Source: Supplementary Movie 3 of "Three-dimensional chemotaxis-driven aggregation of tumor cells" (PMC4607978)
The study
The authors embed human cancer cell lines in a basement membrane gel (growth factor reduced Matrigel), film them for days to weeks, and measure the number, size and velocity of cells and clusters. They compare several lines and seeding densities, and combine this with modelling and simulations.

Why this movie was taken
It shows one of the lines being compared, DU145 (human prostate carcinoma). Cells were detached from standard plates, resuspended as a single-cell suspension in Matrigel and put under the microscope; no drug treatment is mentioned. The imaging is transmitted-light (bright-field) with no fluorescent marker, so grey levels report no specific molecule and objects at other depths are out of focus. The view looks like four adjoining fields joined 2 by 2, with visible seams; these are not separate conditions. The printed clock runs from day 0 to day 16, with 17 frames, about one per day. Scale bar 1 mm. The seeding density of this movie is not stated.

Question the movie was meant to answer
How do the size, number and position of single DU145 cells and any structures they form change over about two weeks in the gel?

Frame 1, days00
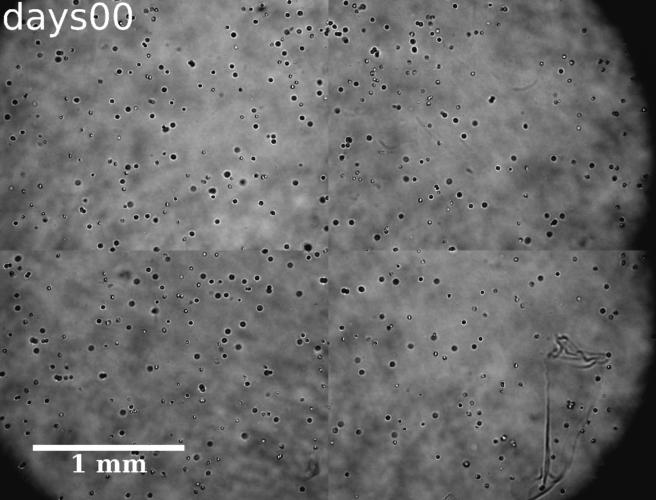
DU145 cells are prostate carcinoma cells of epithelial origin, here stripped of their neighbours and suspended in a gel of laminin, collagen IV and other basement membrane proteins. In other work these cells bind such matrix through integrins and each other through E- and P-cadherin; removing P-cadherin, β-catenin or α-catenin, but not E-cadherin, breaks their contacts (PMC2910720). Each cell therefore has several options: divide in place and build a clonal colony, crawl through the gel until it meets and sticks to others, or die for lack of adhesion and survival signals. Growth alone should enlarge structures without reducing their number or moving them far, whereas migration and merging should leave fewer, larger and displaced ones. The movie can help separate these.

At day 0 the population is still essentially a single-cell suspension. Most cells are compact, round and without visible protrusions, as expected soon after detachment, when the cortex is contracted and adhesions have yet to form. They are scattered throughout the gel, typically tens to a few hundred micrometres apart, with some pairs and small groups that may be incomplete dissociation, chance contacts or overlap in depth. The smaller, fainter bodies are probably out-of-focus cells, debris or dying cells. No organised multicellular structure exists yet.

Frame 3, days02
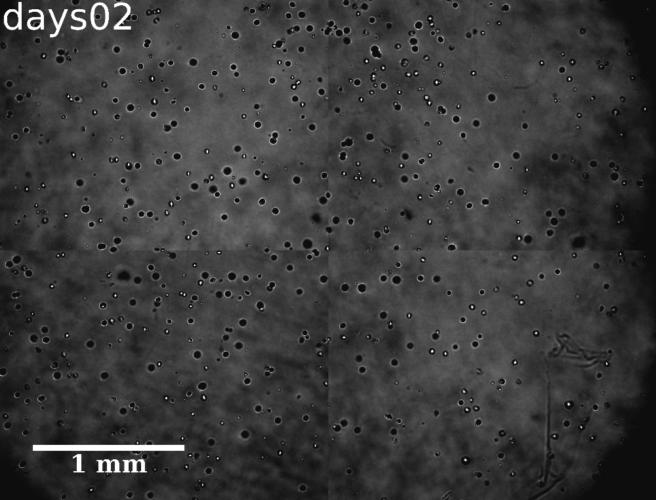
The DU145 cells mostly stay where they were embedded and begin to enlarge in place, while long-range migration is not yet evident. Most bodies and local groupings at day 2 can be matched to day 0, displaced by little more than a cell diameter, and many of the larger round ones are modestly broader. Early division or cell growth probably contributes, but defocus makes small size changes uncertain and individual divisions cannot be resolved.

A few close neighbours may already be joining: beside the fold in the gel, a knot of small bodies present at day 0 is a single compact body by day 1 and remains so. Cadherin adhesion and cortical contraction could explain this, although a change of focus could too. The cells remain round without visible protrusions, so they are probably still establishing integrin contacts and remodelling matrix. Many small bodies now have bright centres, which may only reflect focus and does not establish death. There is no widespread fall in number, so merging is at most local so far.

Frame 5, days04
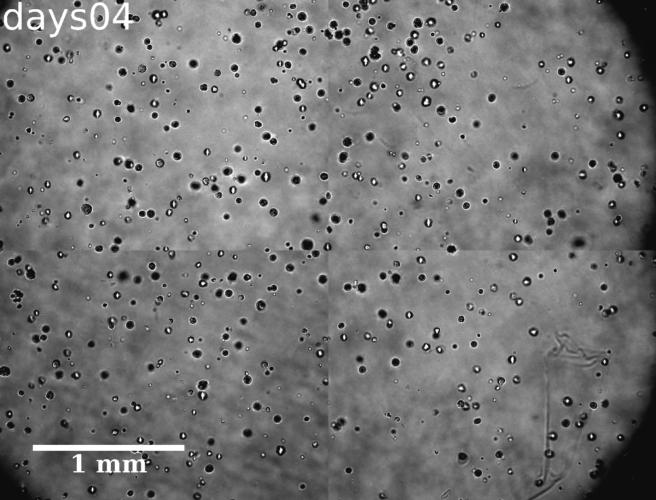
The DU145 cells are now probably proliferating in place, turning single cells into small compact colonies, and a few close groups have apparently already fused. Many bodies that were small and bright-centred at day 2 are broader at day 4 yet hold the same positions, as near the gel fold. Modest enlargement is already visible at day 3, before the brighter illumination at day 4, which exaggerates rims and centres. Their growth makes death unlikely for many bright-centred bodies; the bright spot or slit is probably light focused by a rounded, refractile cell or colony, and does not establish a lumen.

In the crowded upper region, a touching pair is a single broader body by day 4, and a column of small bodies beside it has largely gathered into one. Adhesion between neighbours and cortical contraction could do this, although focus might hide a partner. Larger bodies change less, and a few have bumpy outlines, consistent with several adherent cells, although individual divisions remain unresolved. Most groupings are preserved, without long protrusions or a widespread fall in number, so growth currently outweighs long-range migration and merging. Cells that stay small may be arrested, dying or out of focus.

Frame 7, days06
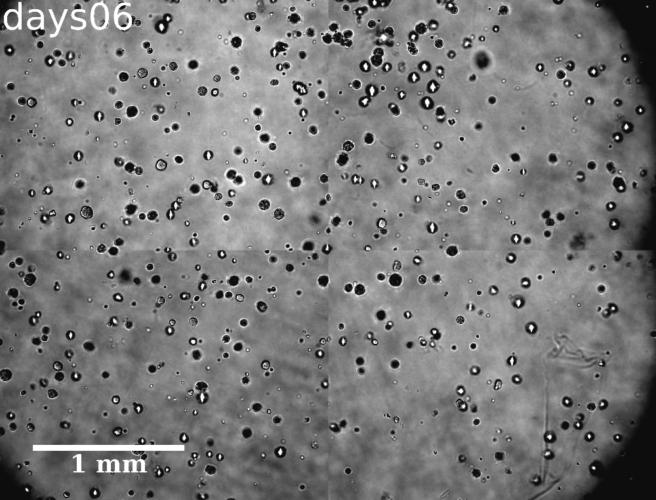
The DU145 colonies continue to enlarge in place, probably by cell division, and more close neighbours now join or approach. Growth is clearest in the crowded upper region, where many round colonies are broader than at day 4. Several larger colonies have granular interiors or lobed edges, suggesting many packed cells. The bright slits share an orientation across separate colonies, which favours light focusing over lumens.

A loose knot of small bodies at the left edge persists through day 5 but is largely one compact body by day 6. Near the right edge, two colonies about 130 µm apart centre to centre through day 5 are about 90 µm apart and nearly touching at day 6; the upper one appears to have shifted roughly 90 µm in that day while colonies around it barely moved. Expansion cannot bring centres together, so short-range crawling or traction through matrix is plausible. Proximity alone does not guarantee fusion: one four-body group remains recognisably separate. Most positions are preserved, so local merging adds to growth without widespread migration. The blurred large body appearing at day 6 probably came from another depth.

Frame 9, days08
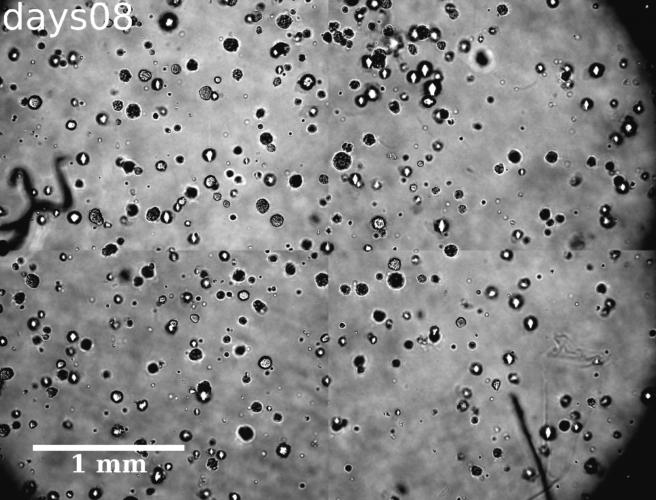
DU145 colonies are now combining local coalescence with continued growth, and some newly joined colonies round up. Near the centre, below the crowded upper cluster, two stacked colonies touch at day 6 to 7; by day 8 the lower one is a round granular body about 120 µm across, and the upper one is reduced to a small two-lobed remnant at its edge, so the larger colony has probably taken in part of it. In the left-hand field, a small body meets a larger neighbour as a lobed, irregular mass at day 7, then becomes a compact round colony. Just above the seam, two members of a trio have become one elongated body with a third still beside it.

This contact-then-rounding sequence strengthens the case for adhesion-driven fusion, probably through cadherin contacts and cortical tension that minimise free surface. Isolated colonies also broaden, so division probably continues. Merging remains selective: some close neighbours stay separate. Near the left edge several colonies shift together, more like gel deformation or drift than independent crawling. The dark strands are probably fibres rather than invading cell cords, since they appear abruptly, without precursor colonies.

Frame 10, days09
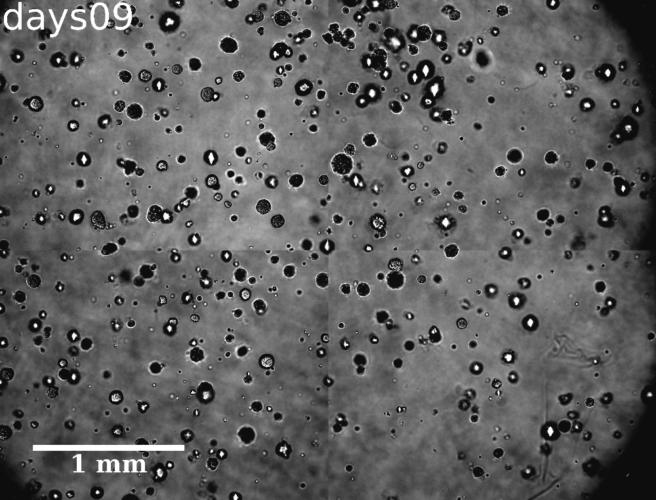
Local coalescence and rounding continue, while most DU145 colonies grow slowly in place. Near the right edge, two neighbouring colonies have become one larger body with a small lobe still attached, and above them a cluster of small bodies is now largely a single round colony. In the left-hand field, a granular colony and its neighbour, separated by a narrow gap at day 8, now touch but keep distinct outlines, so contact precedes any fusion. Below the seam, a lobed mass has become smoother and rounder. These changes fit cells strengthening mutual adhesion and rearranging under cortical tension, though molecules are not visible here.

Many pairs remain apart, so proximity still does not ensure merging. Beside one granular colony, a small body is replaced by tiny fragments, possibly a dying cell or shed debris. The strands vanish without leaving cells behind, confirming they were not invasive cords; small shared shifts of colonies near the left edge again suggest gel movement or drift.

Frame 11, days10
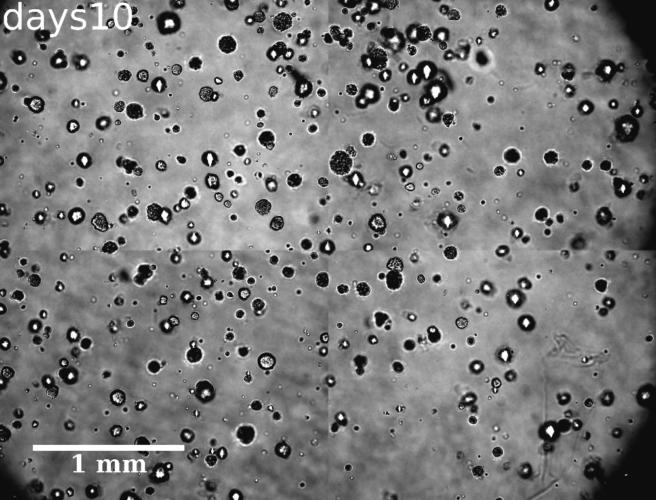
DU145 colonies keep completing fusions that began as contacts, while division probably still adds slow growth. Near the right edge, the body that kept a small lobe at day 9 is now one round colony about 170 µm across, and a lobed group further down the same edge has become a single granular body. In the left field, two touching neighbours now form one mass, and a lobed colony nearby has smoothed. This sequence again fits adhesion spreading along the contact before cortical tension rounds the aggregate.

Contact does not always lead quickly to fusion. Just below the central seam, a granular colony is now flattened like a cap against its darker neighbour, but the boundary persists, as it does for the pair that touched at day 9. Adhesion strength, stiffness or trapped matrix may set the pace.

A blurred tail about 150 µm long now extends from one upper colony and ends at a small colony that was already there at day 9. It could be a cord of cells bridging the two, as breast and melanoma lines build before their aggregates coalesce in the same kind of gel (PMC5338862), or invading cells; its sudden appearance also fits an out-of-focus fibre.

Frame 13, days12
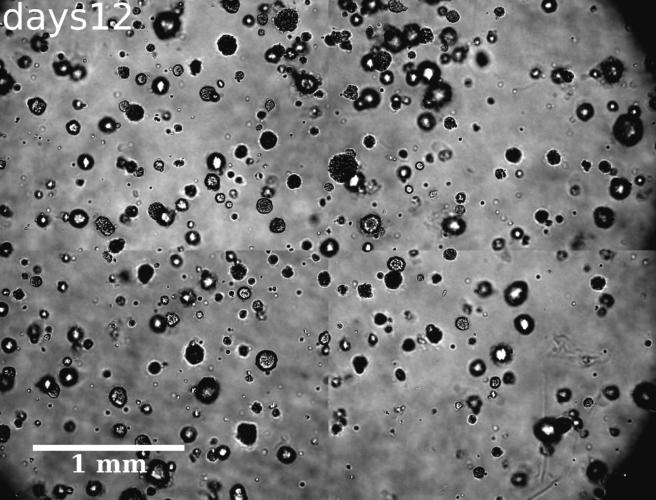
DU145 colonies continue to coalesce locally, and this interval catches several stages of it. Right of centre, two neighbours about 110 to 120 µm apart at day 10 touch at day 11 and form one elongated body by day 12, not yet round. A colony left of the largest granular one absorbs its small lobe and becomes round, and a lobed mass below the left seam compacts mostly by day 11. Beside the gel fold, a growing colony stays joined to a dark neighbour on one side and meets a small one below. Local cell rearrangement and cortical tension remain plausible drivers.

The largest granular colony, about 200 µm across, closes the gap to its bright-centred neighbour, which now overlaps its edge. This could be early adhesion or overlap in depth. Below the central seam, the cap-like colony looks rounder but keeps its boundary, so two days of contact have not produced fusion.

The tail on the upper colony persists and still reaches the same small neighbour while the colony widens toward it. Persistence makes a passing fibre less likely and a cell bridge more so; its tip does not advance, which argues against invasion. The colony at the upper right becomes ragged, perhaps from loosening cells or defocus. Many isolated colonies stay in place with little growth, but others enlarge.

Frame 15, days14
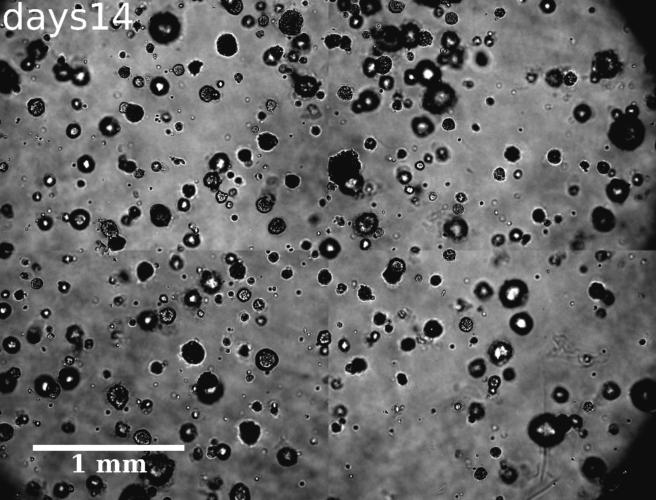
DU145 colonies finish several slow fusions over these two days, so contact that looked stalled was sometimes only delayed. The largest granular colony takes in its small upper lobe, and its bright-centred neighbour now lies within a shared outline, giving a mass about 320 µm long that has not yet rounded. Beside the gel fold, a colony draws in the small neighbour below it, passing through a teardrop at day 13 to a rounded body about 240 µm across at day 14, with its dark neighbour still attached. Below the central seam, the long-resisting pair stays distinct at day 13, but by day 14 the granular partner is drawn over or into the darker one. Overlap in depth remains possible here, though the closer centres favour growing adhesion.

In the left field, a touching pair becomes one round colony, mostly after day 13. Near the right edge, two separate neighbours move into contact, probably by traction or short-range migration.

Just below the left seam, two apparently touching colonies instead move slightly apart, so contact in projection need not mean stable adhesion. Many isolated colonies stay in place with little growth, but the large round colony at the right edge widens from about 200 to 240 µm beside only small neighbours. Division therefore probably still contributes, alongside merging, to the largest structures.

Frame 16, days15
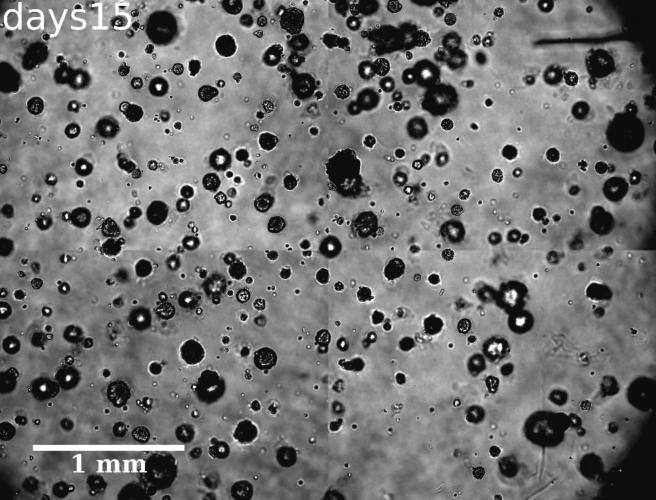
DU145 colonies keep converting contact into fusion, now also at the scale of large colonies. Below the central seam, the pair that resisted for days is now a single compact oval about 140 µm across. Its internal boundary is no longer visible, so overlap in depth becomes a weaker explanation and delayed fusion a stronger one. Near the right edge, two touching neighbours have likewise become one oval body.

Three colonies right of centre, separate at day 14, now touch in a chain. The lower two centres moved roughly 25 to 35 µm closer in a day, which growth alone would not do, so mutual traction through matrix or short crawling is favoured. In the crowded upper cluster, neighbours form a continuous, elongated granular mass.

The largest granular colony's partner becomes granular and irregular, perhaps as its cells mix in, but the mass has not rounded; its blurred fringe does not establish invasion. Further down the right edge, a body that was nearly round at day 14 has become two-lobed, so rounding is not always the end state; the cause, perhaps a neighbour from another depth, is unclear. Most isolated colonies barely change. The new strand near the upper right appears abruptly and is probably a fibre.

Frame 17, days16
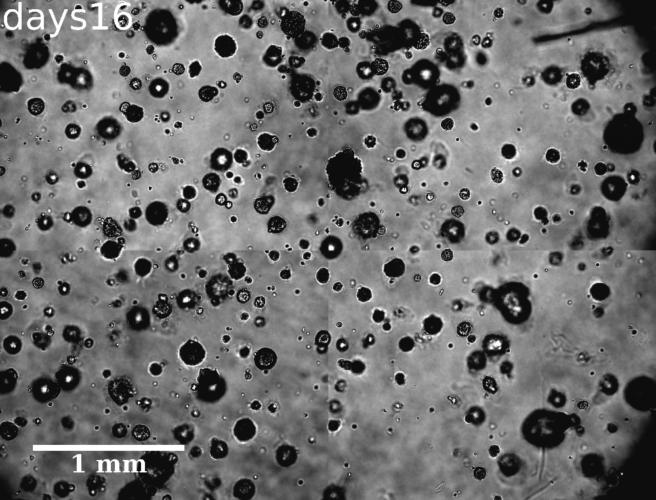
DU145 colonies are still fusing on the last day, and several recent contacts mature quickly. In the chain right of centre, the two larger colonies that only touched at day 15 now share one outline, about 280 µm long, with the third still attached as a lobe. The oval near the right edge has become a round colony about 130 µm across, and a lobed colony at the left seam has also rounded. This fits strengthening adhesion and cortical tension rearranging cells faster than division could.

Pace still varies: the largest granular colony remains irregular, and the body near the right edge that became two-lobed at day 15 elongates further instead of rounding. The colony beside the gel fold is now about 265 µm across yet still carries its dark neighbour as a lobe. The colony at the upper right keeps its ragged edge, perhaps from loosening or shed cells, or defocus. The tail of the upper colony still joins the same small neighbour, so it did not advance as an invading strand. The fibre tilts without growing.

Over 16 days, growth in place was joined by selective local merging, leaving a few large aggregates among many small colonies that stayed put. Sustained invasion was never evident.

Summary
DU145 cells settle as single cells in basement membrane gel, enlarge in place, and build larger aggregates by merging with neighbours while many continue to grow. At day 0 most are round and separate. Through days 2 to 6 they mostly keep their positions and broaden into compact, often granular colonies, most likely by division, although no single division is resolved. A few close groups apparently join by day 4; joining becomes common from about day 6 and continues to day 16. Colonies touch, share a lobed outline, then sometimes round up. Growing cadherin contacts and cortical tension are a plausible cause, but no molecule is visible here. The pace varies: a pair below the central seam touches by day 9, keeps its boundary for days, and is one oval by day 15. Some centres move together, which suggests traction through matrix or short crawling. By day 16 a few masses reach about 250 to 350 µm among many small, nearly stationary colonies. Sustained invasion is not evident, unlike the PC3 movie of the same study, where colonies grow spikes from about day 12.

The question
The movie answers partly. Size is clearest: the median outlined body widens from about 30 µm at day 0, a blurred upper limit, to about 75 µm at day 16, and the largest tenth from over 40 to over 150 µm. Number falls only modestly: roughly 375 to 400 outlined bodies at days 4 to 6 become about 320 to 330 at days 15 to 16, and focus changes add uncertainty, especially earlier. Merging lowers it locally, as in the trio and pairs followed between days 8 and 16. Positions mostly persist: tracked bodies shift a median of about 30 µm over days 9 to 16, partly shared through gel movement, although one colony near the right edge appears to shift about 90 µm between days 5 and 6. Daily frames without depth or cell labels cannot separate division, crawling and traction, or give reliable velocities.

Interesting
First, fusion speed differs greatly: some touching colonies merge within a day, whereas others keep a boundary for days. Matrix trapped between them, or uneven adhesion, could delay it; in DU145 monolayers contacts depend on P-cadherin and α-catenin more than on E-cadherin (PMC2910720). I am fairly sure of the variation, not of the cause. Confocal imaging of laminin, P-cadherin and α-catenin at contacts, with adhesion blocking, would test this.

Second, isolated colonies differ widely in late growth. Between days 9 and 16 the typical one widens only about 10%, including two right of centre that barely change, yet one in the left field doubles its width from about 85 to 170 µm, and the large colony at the right edge goes from about 165 µm at day 10 to 260 µm while meeting only small neighbours. Clonal differences, depth in the gel, nutrients or balanced death could explain this, and defocus may inflate some widths. I am moderately sure of the spread. EdU and caspase labelling with depth-resolved imaging could distinguish these.

Third, one upper colony carries a tail from day 10 to day 16 that ends at the same small neighbour, and the upper-right colony is ragged from about day 11. The tail could be a bridge of cells like those that pull breast and melanoma aggregates together in Matrigel (PMC5338862), and the ragged edge could mean shedding, death or early dispersal, but defocus is possible, so confidence is low. Three-dimensional imaging with nuclear and viability dyes would tell.

